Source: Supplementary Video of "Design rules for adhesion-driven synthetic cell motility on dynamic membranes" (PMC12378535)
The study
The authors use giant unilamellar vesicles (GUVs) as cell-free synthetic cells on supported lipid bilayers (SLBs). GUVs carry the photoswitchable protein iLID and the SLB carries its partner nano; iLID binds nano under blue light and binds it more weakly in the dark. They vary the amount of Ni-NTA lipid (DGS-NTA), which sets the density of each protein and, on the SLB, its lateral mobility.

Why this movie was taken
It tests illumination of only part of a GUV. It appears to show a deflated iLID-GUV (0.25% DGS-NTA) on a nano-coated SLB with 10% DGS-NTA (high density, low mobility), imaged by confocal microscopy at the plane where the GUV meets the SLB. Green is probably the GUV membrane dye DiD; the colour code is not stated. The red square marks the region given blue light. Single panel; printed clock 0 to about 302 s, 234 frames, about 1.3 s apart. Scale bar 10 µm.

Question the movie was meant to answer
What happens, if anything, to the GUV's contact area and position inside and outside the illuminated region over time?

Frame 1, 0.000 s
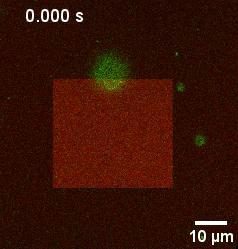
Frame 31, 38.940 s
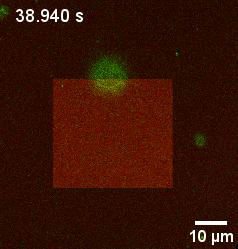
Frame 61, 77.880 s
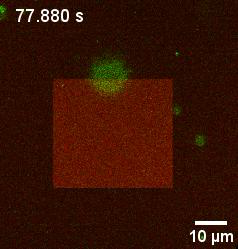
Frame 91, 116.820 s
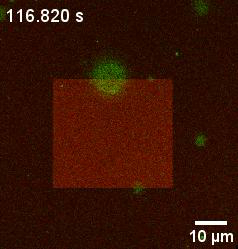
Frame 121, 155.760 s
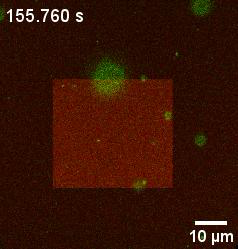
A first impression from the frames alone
Partly lit vesicle moves persistently toward light, then stalls just past half lit. Seen: the lit share rises from about a third to 55-60%. The notes measure about 2.4 µm of inward movement, against roughly 1 µm expected from the vesicle's own jitter. Most of it occurs before about 234 s, and little follows. Inference: this could be weak light guidance, in which lit-side iLID-nano bonds bias random steps. The late stall is informative. A simple adhesion-energy step at the border should pull hardest when the border crosses the vesicle's middle, so stopping there suggests either pinning by slow nano-held bonds or no light-driven pull at all. Slow flow remains possible, and there is only one vesicle.

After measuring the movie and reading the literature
Vesicle creeps into light, as paper already plots
One half-lit artificial cell creeps about 2.4 µm into a blue-light square over five minutes and slows near the end, a result the paper itself plots and explains; with no dark or reversed-light control, a light pull cannot be cleanly separated from wandering or slow flow.

The deciding tests cannot be run here: there is one movie, one vesicle, and no dark or reversed-light record. What follows is seen in 1 of 1 border-straddling vesicle; cause is untested.

The vesicle does creep into the blue-light square. Its fitted centre moves about 2.4 µm inward and 1.4 µm sideways as its lit share rises from 0.32 to 0.58. Profile edges agree. A synthetic still disc with the same brightness change and growth gives no more than 0.04 µm of false motion. The front advances 2.9 µm and the rear 1.8 µm because the disc also widens by about a fifth in area, by spreading or by a focus change. Two of two stuck objects stay put, so the stage did not drift.

Wandering alone would give about 1 µm, so the inward motion has a chance of about 1%; the sideways motion is not clearly beyond chance. Slow flow remains open. Of 11 loose small-vesicle tracks near the border, 9 go toward or deeper into light, but 8 go down and 9 left, the large vesicle's own directions. They fit both readings. One goes 4-5 µm out of the light. Step correlations are too few to help.

The stall is modest: 0.48 µm/min before 234 s and 0.14 after, with an earlier pause almost as slow. Recording ran until the vesicle stopped, so a flat ending is partly selected. The speed does not peak at half-lit, against a simple energy step with constant friction, but rising bond friction and no pull explain that equally.

The paper already reports it. Fig. 5B is this movie rotated, and Fig. 5C plots lit area rising and unlit area falling, flattening late. The text gives 0.4 µm/min on average and blames irreversible adhesion for halting. Fig. S10 shows one more vesicle, which gains lit area only after about 380 s, and Fig. S9 a low-density one that does not move. S10 does not settle the flow question, since figure orientation need not be stage orientation. Weak light response for this pairing in Figs 3F and S7A is also against a strong pull. The nearest other opened work, PMC12080341, shows passive drift along ligand gradients.

A small methodological point remains: the lit square adds green background, inflating thresholded lit area. Half-lit falls at about 170 s corrected, 92 s raw, and 40-50 s in Fig. 5C; this explains only part of the gap and does not change the direction. Verdict: confirmed, ordinary, already reported.

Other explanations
1. Random wandering of a loosely held vesicle, 22%. For: about 1 µm rms expected; large sideways wander; recording stopped when the vesicle stopped moving inward, so a final stall is partly a selected ending. Against: p about 0.01.
2. Slow flow or tilt, 17%. For: of 11 loose small-vesicle tracks near the border, 8 net move down and 9 net move left, the same image directions as the large vesicle. Against: the upper-right vesicle does not move down (-0.1 µm), and 2 of the 9 light-ward tracks move right. 13 s step correlations with the large vesicle (y 0.27, 0.33, -0.01) are no larger than with a stuck object (0.28), but there are only 11-14 independent steps, so this test is weak. The same 11 tracks go toward or deeper into light in 9 of 11, so they fit light bias as well as flow and do not decide; tracks are selected, short, and perhaps repeat vesicles.
3. Threshold or light bleed-through artefact, under 3%: the inward shift survives correction, edge measurement and synthetic controls.
4. Focus change or settling could explain the area growth, not the shift; no z data.
The stall argument: a simple energy step with constant friction fits poorly, but rising bond friction and no pull fit equally, so it does not discriminate.

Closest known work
PMC12378535 (opened, the source): same vesicle, same result, same halting explanation. What is left as new: only the sideways motion, neighbour tracks, random-walk comparison and threshold bias. PMC12080341 (opened, passages): DNA-linked GUVs drift up ligand-density gradients by passive bond turnover, stochastic motion dominating, no clear bias for the strongest linkers; convection or gravity drift when too weak. Same biased-bond idea; differs in graded DNA ligands and many vesicles versus one vesicle at a sharp light border. The group's earlier iLID-micro work on PEG (up to 4.9 µm/min) is known only as ref. 21 of the source; searches 10, 14, 18 did not return it, so unopened.

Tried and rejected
Stage drift (2 of 2 stuck objects fixed); repeated frames (no near-zero differences); false motion from brightness change or growth (synthetic, 0.04 µm or less); raw-threshold lit share (biased). Tried and undecided: step correlations with neighbours (too few steps); tally of 11 loose tracks (9 toward light, but 8 down and 9 left).

